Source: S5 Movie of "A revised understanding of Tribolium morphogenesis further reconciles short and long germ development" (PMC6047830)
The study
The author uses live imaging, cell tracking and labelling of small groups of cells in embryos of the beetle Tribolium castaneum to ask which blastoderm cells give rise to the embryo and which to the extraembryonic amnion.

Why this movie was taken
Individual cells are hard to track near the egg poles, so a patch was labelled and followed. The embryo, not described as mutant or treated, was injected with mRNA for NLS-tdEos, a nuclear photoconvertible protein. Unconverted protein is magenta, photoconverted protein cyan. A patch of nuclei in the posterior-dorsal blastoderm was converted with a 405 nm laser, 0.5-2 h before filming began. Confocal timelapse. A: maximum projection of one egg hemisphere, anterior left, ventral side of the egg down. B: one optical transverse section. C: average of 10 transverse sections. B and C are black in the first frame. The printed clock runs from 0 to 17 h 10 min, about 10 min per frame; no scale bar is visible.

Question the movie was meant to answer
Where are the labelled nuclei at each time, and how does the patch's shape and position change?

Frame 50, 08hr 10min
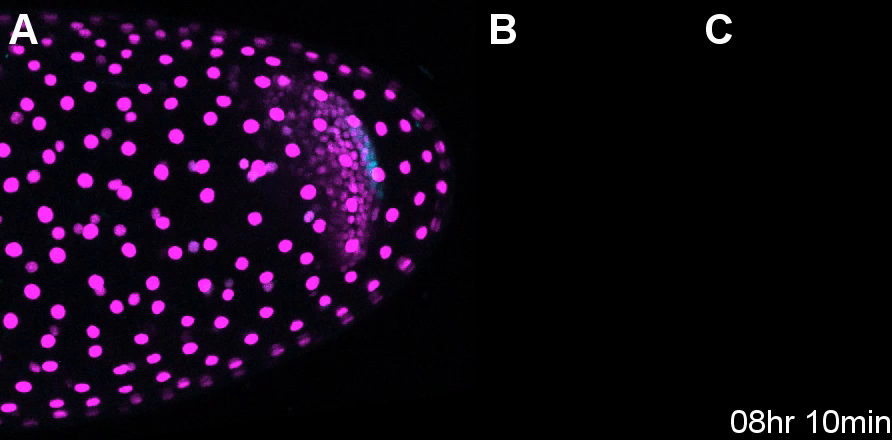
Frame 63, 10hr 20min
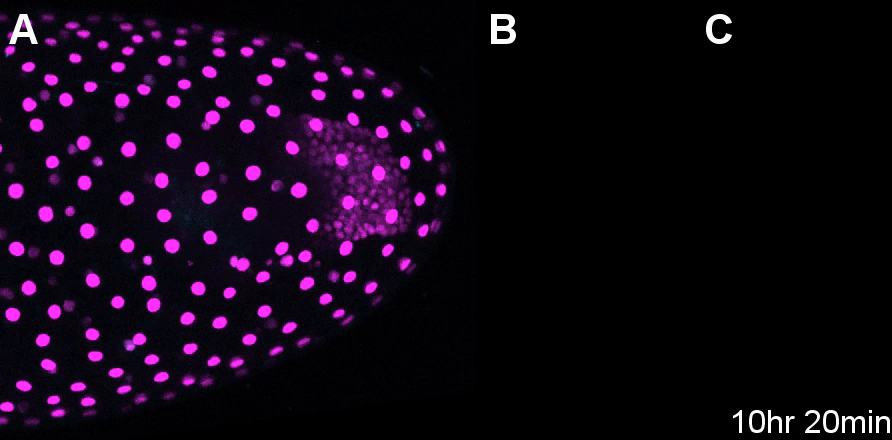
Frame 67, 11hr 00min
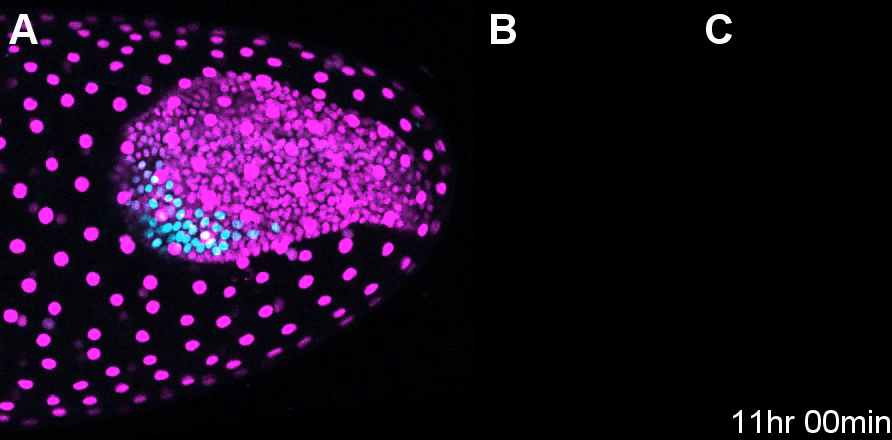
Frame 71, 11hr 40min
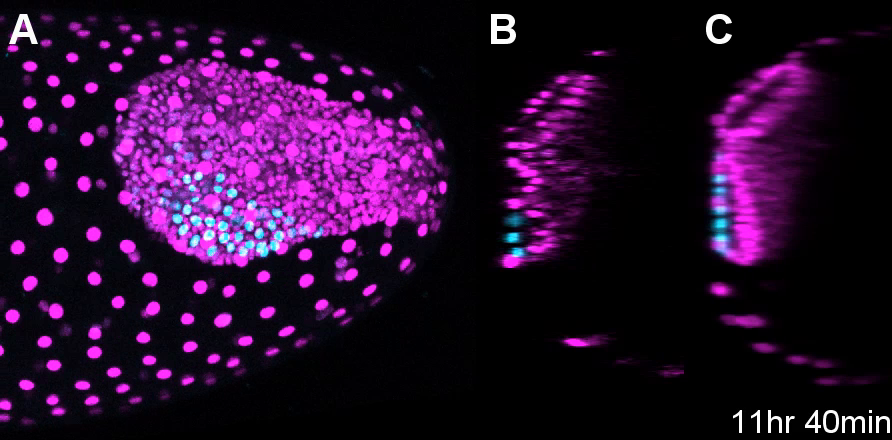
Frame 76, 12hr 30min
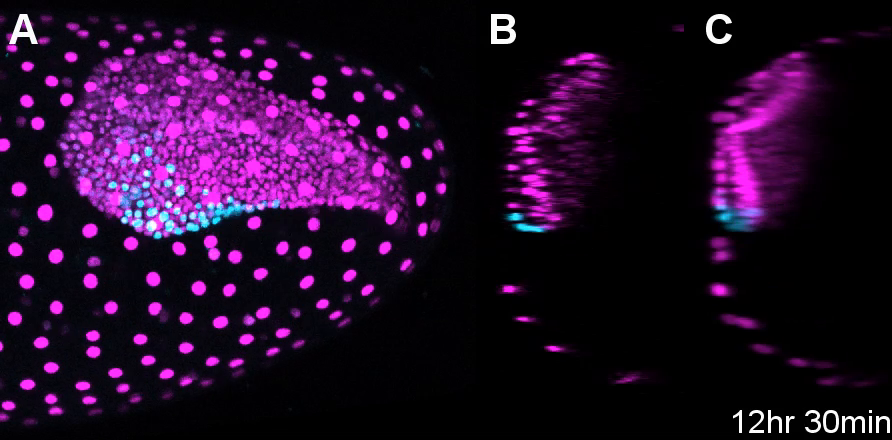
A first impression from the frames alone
The labelled strip changes from the dorsal/trailing side of the visible germband cap to its ventral/leading side while out of sight. At 8h20-9h10 the bright converted nuclei lie along the dorsal-posterior side of the visible cap, with unlabelled cells ventral and anterior to them. At 11h00 they lie at the ventral and leading side, with unlabelled cells dorsal and posterior. Partly converted nuclei are toward the anterior end both times. The notes describe both states but not the reversal. Inference: the germband end may twist about its long axis, or roll over as it sinks. Alternatively, a different part or face of the same tissue may be in view each time. A real twist could have a handedness.

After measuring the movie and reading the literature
Labelled strip seems to switch sides
In one beetle embryo, a labelled strip of cells first has most visible unlabelled tissue on one side and 80 minutes later on the other, most simply because the tail changes pose and shows a different face, although individual unlabelled cells were not followed.

The labelled strip really does appear to change sides. Unlabelled tissue lies mainly anterior-ventral of it in 13 of 13 frames at 8-10 h and mainly posterior-dorsal in 5 of 5 frames from 11 h; within 60 px the counts go from 402 vs 4156 (posterior-dorsal vs anterior-ventral, frame 51) to 4673 vs 307 (frame 67). Serosa nuclei stay put, so the egg did not turn.

What caused it is not settled by this movie. There are no sections before frame 68, and both unlabelled flanks have the same colour, so nobody can say from the pixels whether they swapped. Three things favour a change of view. In frames 54 and 57 unlabelled nuclei flank the strip on both sides, so the early trailing edge is partly a visibility limit. From frame 62 a new unlabelled sheet rises at the posterior and spreads forward, while dim cyan is detectable in 5 of 6 gap frames. The partly converted end stays anterior-dorsal in 18 of 18 frames, excluding an in-plane half-turn but not a roll about the strip.

The paper's schematic draws the early tail raised in the yolk with its dorsal epithelium posterior, later flat under the serosa. On that geometry different faces would be seen before and after. Matching the visible cells to those faces is inference.

A roll may contribute, but the evidence is mixed. Cyan shifts ventrally 57 px over frames 59-65, yet only 20 px over 57-67, with back-and-forth movement earlier and an untracked jump in x at 66-67. Rolling within the serosa is known: the source states it. In S1 the germband midline shifts 194 px over frames 1-33 while the serosa shifts 0-3 px per 8-frame step, then drifts back about 100 px by frame 129; that measure does not separate rolling from change of shape. Earlier work found rotation in 59% of 69 embryos, and a 16-embryo set gives 6 clockwise, 6 counter-clockwise and 4 near zero: no single direction, though the larger angles are clockwise.

S7 is the only comparable labelled tail. It surfaces as abruptly but shows no rapid flip: the patch is posterior-dorsal in 15 of 16 frames (64-79). Later, unlabelled tissue dorsal of it slowly increases to 0.62 (frame 100). Its patch position differs, so it is a weak control.

The source's figure of this embryo begins at 670 min, after the event. I call it one undescribed instance of known germband movement; a local tail twist remains possible but unsupported.

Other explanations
1. Large twist or roll-over of the tail about its long axis, near 180 degrees (about 15%). For: visible side reverses; turning about the strip's own axis would also keep the partly converted end where it is, and the like-coloured flanks cannot be told apart. Against: a posterior sheet is seen surfacing; both flanks already show in 54 and 57; no rapid flip in S7. Not excluded.
2. In-plane turn near 180 degrees (under 2%). Against: partly converted end anterior-dorsal in 18 of 18 frames.
3. Egg or stage rotation, splice or focus change (under 3%). Against: static serosa nuclei. Focus alone would not bring in a sheet from the posterior.
4. Labelled cells moving across the sheet, the paper's dorsal-to-ventral flow (about 5% as main cause). For: that flow is visible from 670 min. Against: change completes in about 80 min as a new sheet surfaces; flow before frame 67 was not measured.

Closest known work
Nearest, PMC4786423 (opened, passages): 59% of 69 Tribolium embryos rotate during early germband extension relative to the serosa, up to 90 degrees about the AP axis. Same: germband moves under a fixed serosa. Differs: no labelled patch on the tail.
PMC13569860 (opened, passages and Table 1): of 16 light-sheet embryos, 6 clockwise (about 41-55 degrees), 6 counter-clockwise (about 5-37), 4 about zero. Same: rotation in both directions. Differs: does not address which face of the tail is shown, in the passages read.
PMC12705995 (opened, passages): the germband can rotate around the AP axis.
PMC6047830 (source, passages): states rotation and pulsation.
Left as new: only this one undescribed side change of a labelled strip.

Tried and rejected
Whole-germband centroid offset: serosa contaminated both masks and it missed the obvious frame 67 state; replaced by checks. A check failed on a missing module. Strip-normal split in S7 is unstable for a compact patch (0.78 in frame 64, 0.71 in 77, 0.43 in 90), so centroids were used: patch posterior-dorsal of the unlabelled centroid in 15 of 16 frames (64-79; frame 64 is the exception, patch anterior). An earlier draft said neighbour order was shown to be preserved; withdrawn, because both flanks are magenta and cannot be told apart. An earlier draft also used frames 59-65 alone as evidence for roll; the start frame favours it, and frames 57-67 give a smaller shift.

